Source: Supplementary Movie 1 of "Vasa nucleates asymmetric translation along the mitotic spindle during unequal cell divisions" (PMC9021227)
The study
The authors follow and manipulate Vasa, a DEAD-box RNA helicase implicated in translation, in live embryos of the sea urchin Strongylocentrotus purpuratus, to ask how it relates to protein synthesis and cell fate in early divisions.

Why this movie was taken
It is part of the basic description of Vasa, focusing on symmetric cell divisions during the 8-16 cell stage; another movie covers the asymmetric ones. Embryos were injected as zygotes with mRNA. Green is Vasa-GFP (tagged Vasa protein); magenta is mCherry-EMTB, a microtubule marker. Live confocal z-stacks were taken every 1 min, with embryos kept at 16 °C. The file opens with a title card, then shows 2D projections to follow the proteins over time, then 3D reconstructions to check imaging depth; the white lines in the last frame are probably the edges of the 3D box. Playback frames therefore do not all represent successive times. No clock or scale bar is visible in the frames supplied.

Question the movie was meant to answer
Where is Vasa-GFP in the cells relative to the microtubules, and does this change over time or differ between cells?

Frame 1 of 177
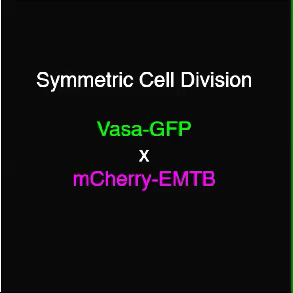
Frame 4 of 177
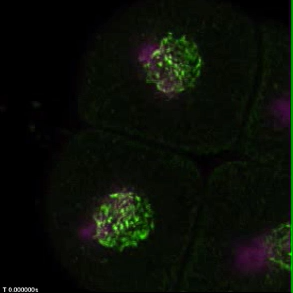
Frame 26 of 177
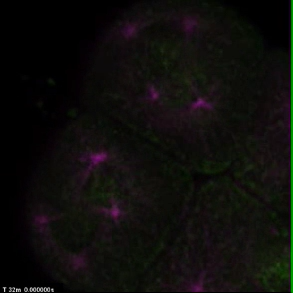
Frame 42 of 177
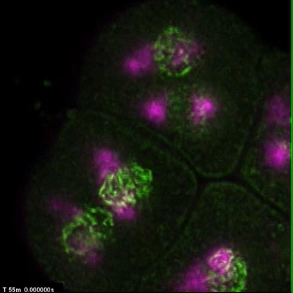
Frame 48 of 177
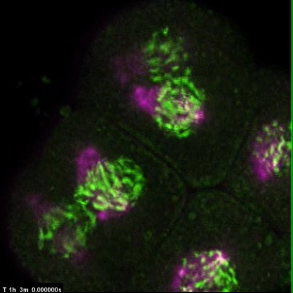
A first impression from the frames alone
Vasa follows the shape changes expected of chromosomes, so the strands may mark chromosomes or their immediate surroundings. Seen: Vasa goes from separate short rods over a round territory to thicker rods, then to a narrow bar or compact mass, and then to two separating masses. EMTB stays mainly at the poles. Established: earlier sea urchin work described Vasa on the spindle and near separating chromatids. Inference: a general spindle-matrix protein need not collapse to a plate and split, whereas chromosome-bound or chromosome-hugging material would. Even the rim-first pattern could fit, since prophase chromosomes can lie against the nuclear envelope. The notes favoured ER or envelope for the rim; this rival explains rods, bar and split with one structure.

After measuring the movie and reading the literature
Vasa strands probably belong to spindle, not chromosomes
Glowing Vasa strands in dividing sea urchin cells thicken, narrow and split in a way that resembles chromosomes, but in three measured spindles of a second movie they run roughly pole to pole, and the paper's DNA-stained embryos show Vasa filling the spindle and lying between separating chromosomes.

The test that would settle this, live Vasa with a DNA marker, does not exist in the movies opened. What follows is geometry plus fixed DNA images from the paper.

The shape sequence the first reader described is real. In the upper cell a round territory (66x62 px at frame 4, 74x72 at frame 10) narrows to 70x41 px at frame 15 and separates while its signal doubles and then fades. Saturation is negligible, and Movie 2 repeats the behaviour. The second round stops at rim and rods.

The bar, however, is not a plate. A metaphase plate lies across the spindle; in 2 of 2 measurable cells of this movie the bar lies near the direction in which daughter nuclei are later found (79-86 against about 72 degrees; 119-150 against about 129 degrees). In Movie 2 the rods lie within 30 degrees of the pole axis in 3 of 3 spindles, best in the animal one (0-13 degrees).

Several measurements go the other way. The Vasa zone is twice as long as wide along the axis in only 1 of 3 Movie 2 spindles; one is near round, and one vegetal spindle has, at frame 5, a band wider across the axis (34 px) than along it (20 px), before narrowing. In the main movie, rod-to-pole angles miss by about 20-45 degrees and the lower cell's late strands run across its later division axis. I have therefore lowered my confidence.

Fixed embryos in the source paper carry most of the remaining weight. In Fig. 4a,d DNA sits within a larger Vasa area at metaphase, and in side-on anaphase and telophase spindles Vasa lies between the DNA masses. This was judged by eye from low-resolution projections; vegetal spindles also have Vasa at or beyond the vegetal DNA. 'Immediate surroundings' holds only in the loose sense of the Fig. 1c legend.

My conclusion, about 80% likely, is that these strands belong to the spindle territory and are shared out along the division axis. That the live bar equals the fixed bar is inference. Whether strands follow microtubules, membranes or granules is untested; EMTB overlap is contaminated by colour compression. A prophase-only chromosome association remains open.

The nearest opened paper outside this study describes Vasa bodies around, then partly between, chromosomes in Drosophila germline stem cells. Later sea urchin work reports Vasa and TDRD7 spindle granules. Only the strand geometry is left undescribed, so interest is low.

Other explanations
1. Vasa on chromosomes throughout (about 6%). For: shape sequence; LR band across the axis at Movie 2 frame 5. Against: Vasa in the interzone between DNA masses; bar along later division in 2 of 2 cells. 
2. Vasa hugs chromosomes in prophase/prometaphase only, then moves to the interzone (about 12%). For: no DNA image at prophase was found to exclude it; a comparable shift is described in Drosophila germline. Against: no positive evidence; perinuclear Vasa or membrane explains the rim equally. 
3. Sub-rivals within the best explanation, not separable: microtubule bundles (for: alignment, EMTB streaks; against: EMTB-rich poles lack Vasa), spindle membranes (for: rim onset; no ER marker), RNA-protein granules drawn into strands (for: Vasa/TDRD7 granules). 
4. Display, focus or saturation artefact (about 2%): ordered change in several cells, minimal saturation, repeats in Movie 2.

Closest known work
PMC9021227 (opened): same protein and stage; Fig. 4 already shows Vasa against DNA, fixed and at low resolution. PMC3055801 (opened): Drosophila germline stem cells, Vasa bodies around chromosomes to metaphase, then some near and some between separating chromatids. Same: around, then between. Differs: bodies, germline, linked to condensin. PMC12925329 (passages read): Vasa and TDRD7 granules on the sea urchin spindle and perinuclear. What is left as new is only descriptive: the roughly axial strand texture, which the passages read do not measure. The 2011 sea urchin Vasa paper could not be opened.

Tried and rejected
Rod-by-rod EMTB overlap in the main movie: rejected, green edges imprint on magenta through colour compression. Rod-to-pole angles in main cells A and B: weak, unstable pole picks and tilted spindles, and they disagree by 20-45 deg. Claim that Vasa never forms a band across the axis: rejected, Movie 2 LR does at frame 5. Claim that the zone is elongated along the axis in general: narrowed to 1 of 3 spindles. Frames 42-48 as a full repeat: rejected. 3D part: not used for angles because the view rotates. Pixel measurement of Fig. 4: figure files not in sandbox.

